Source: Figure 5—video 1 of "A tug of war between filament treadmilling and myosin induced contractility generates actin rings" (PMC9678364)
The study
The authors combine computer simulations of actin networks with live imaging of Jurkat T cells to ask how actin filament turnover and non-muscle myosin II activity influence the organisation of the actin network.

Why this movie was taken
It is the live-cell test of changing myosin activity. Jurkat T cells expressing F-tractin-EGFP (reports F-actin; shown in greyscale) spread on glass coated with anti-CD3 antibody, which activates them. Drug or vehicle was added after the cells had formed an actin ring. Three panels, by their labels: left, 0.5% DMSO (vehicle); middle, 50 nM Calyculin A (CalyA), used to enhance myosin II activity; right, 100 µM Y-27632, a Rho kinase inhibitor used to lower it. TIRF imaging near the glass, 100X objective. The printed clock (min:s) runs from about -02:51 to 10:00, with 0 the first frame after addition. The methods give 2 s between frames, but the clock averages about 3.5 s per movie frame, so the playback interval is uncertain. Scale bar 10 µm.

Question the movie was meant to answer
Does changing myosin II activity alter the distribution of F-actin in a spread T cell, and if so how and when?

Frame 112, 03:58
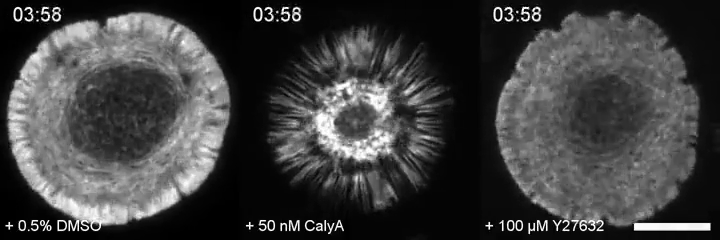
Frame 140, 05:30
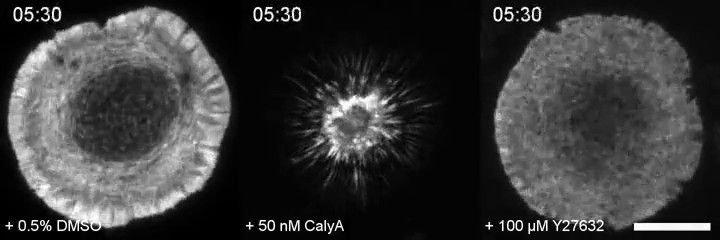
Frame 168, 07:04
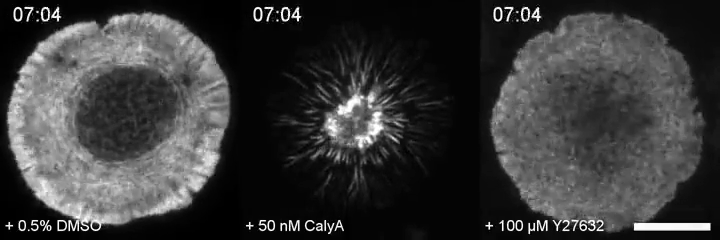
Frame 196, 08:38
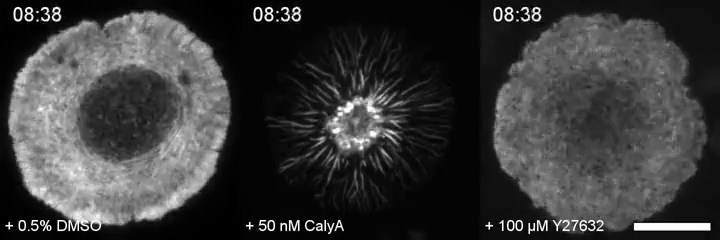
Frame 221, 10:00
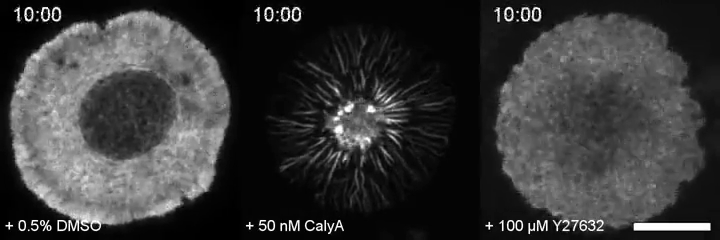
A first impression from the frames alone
Radial F-actin bundles refill after the sheet has collapsed, without a lamellipodium returning. Seen: strands dim and shorten by about 05:30, then from about 07:00 become longer, sharper and more numerous out to the old margin, while the core dims and no sheet returns. Known: retraction fibres contain bundled actin and stay attached at adhesions; TIRF signal also depends on membrane height. Inference: once branched edge actin is lost, subunits may be taken up into parallel bundles by formin-type assembly or bundling, so calyculin A would switch network type rather than only contract it. Membrane settling back toward the glass is the main rival.

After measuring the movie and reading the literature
Faint radial actin returns after drug-induced collapse
In the one cell filmed, after a myosin-boosting drug collapses a T cell's actin sheet, faint radial actin strands fade and then brighten and lengthen again inside the old cell outline, but the movie cannot tell new actin from old strands settling back onto the glass.

First, what is missing: no membrane or height signal, photobleaching or formin inhibitor is available, so the cause is untested, and only one calyculin-treated cell can be examined.

In that cell, myosin hyperactivation pulls the actin sheet into a compact core, and radial strands fade until about 05:30-06:00. Then they come back. Signal outside the core rises about 45%, and strands at r=80 px go from 9 to 33, with brightening of at least 1.3-fold in 11 of 12 sectors. Median tips advance from 69 to 85 px, short of the 93 px at 03:58. The recovery is small, about 9% of the early signal, and starts earlier than the first reader said. Some of the crispness near 08:20 is a video refresh, since three unrelated panels jump together. No bright lamellipodium returns, though a dim haze inside the old outline brightens.

Is this new actin, or old strands sinking back into the thin TIRF layer? A uniform settling should brighten strands and the space between them alike. Measured at least 4 px from any strand, haze rises 1.7-fold at r 78-90 while strands rise 5-fold, and 1.2-fold against 2.4-fold at r 65-78. The strand mask favours late strands, so these ratios are upper estimates; percentiles without it point the same way more weakly, and at r=56 there is no difference. Strands also keep rising after f188 while haze is flat. I therefore favour real accumulation in strands plus some re-settling, at about even odds.

Several measurements go against it. Only 12 of 27 strands recover in outward order; 2 go inward and 13 show neither. Haze co-varies with strands in 12 of 12 sectors. Some strands match earlier ones beyond chance, and each strand could be lowered individually. Equally, two points I first took as support for membrane returning ahead of actin do not stand: the haze edge is ahead largely because its threshold is lower, and its lead in time is not significant (8 sectors to 3, p=0.23). Weak latrunculin also shows rebound in 4 of 12 sectors, so the comparison is not clean.

The paper describes collapse only. Figure 5a's images stop at 400 s, but its profile to 10 min shows the late outer rise. The mean of 14 cells shows no rebound, and Figure 5 supplements 1 and 2 do not show the effect. The nearest other paper opened concerns cortex reforming in blebs. What remains new is a measured, strand-specific recovery in one cell; a switch of network type is neither shown nor excluded.

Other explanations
A. Margin or individual strands settling back into the TIRF field, with little new F-actin, about 35%.
For: haze rises with strands; tips stop at the old outline; some strands persist; 13 of 27 strands show no radial order. Using p10 haze, the strand/haze ratio at r 75-85 stays 3.8-4.6 from f140 to f188.
Against: strictly off-strand haze rises much less than strands; the p10 ratio is not constant at r 85-92 (19.3 to 5.1, with haze near the 8-bit floor). A uniform height change therefore fails, but strand-specific lowering remains possible.
Evidence I no longer use: the haze edge lying ahead of tips is largely a threshold effect (5.2 against 12; a 5 px gap already exists at f46). Haze leading strands is not shown: 8 of 12 sectors lead, 3 lag, 1 tie, sign test p=0.23.

B. Codec or focus as the main cause, about 10%.
For: f191 jump; coarse haze blocks. Against: gradual rise from f150 before f191; core and periphery move oppositely; background flat; strand width near constant at r=55 (2.9-3.1 px). Outer widths fall from about 5 to 3.5-3.9 px, so a focus or height part is not excluded.

C. Transfer of subunits from the core, about 5%. For: core plus periphery total roughly constant, 842 (f140) to 794 (f221). Against: core falls mostly after f181 when most refill is done; display scale unknown.

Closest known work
Nearest: PMC9678364, the source (opened): same cell; collapse reported, late outer rise only visible in a plotted profile. Left as new: describing and measuring the strand-specific rise, in one cell.
PMC4632591 (opened, passages): blebs expand, then an actin cortex reforms inside. Same: actin returning under an actin-poor membrane. Differs: a model of blebs, not radial bundles or T cells.
PMC13170354 (opened, passages): blocking Arp2/3 with CK-666 gives blebbing and pointed protrusions in CD4 T cells. Same: altered protrusion without a normal lamellipodium. Differs: no calyculin, no collapse and refill.
PMC7049817 (opened, passages): T-cell synapse tension and lamellar fluctuations; no calyculin refill in those passages.
PMC1847834 (abstract only): calyculin A in spermatocytes; different system.
PMC5119941 (tried, not in the open collection): T-cell actomyosin arcs, a lead from memory.
Ten title-and-abstract searches found no report of this refill; that is a limited search.

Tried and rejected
- Uniform settling as a full account: rejected after measuring haze at least 2, 3 and 4 px from strands; it rises less than strands at all three distances. My earlier constant-ratio argument used p10 and held only at some radii.
- Haze-edge lead and haze-time lead as evidence for membrane first: withdrawn (threshold effect; sign test p=0.23).
- A clean outward-moving tip in most strands: not found, 12 of 27.
- Identical strands merely re-lit: pattern correlation with the end at r 60-75 is 0.31 (f127), 0.45 (f140), 0.67 (f171), 0.91 (f201), so it also reorganises.
- LatA as a clean negative: 250 nM rises in 4 of 12 sectors; its film also ends at 05:00.
- Whole-effect codec artefact: the rise precedes the f191 jump.

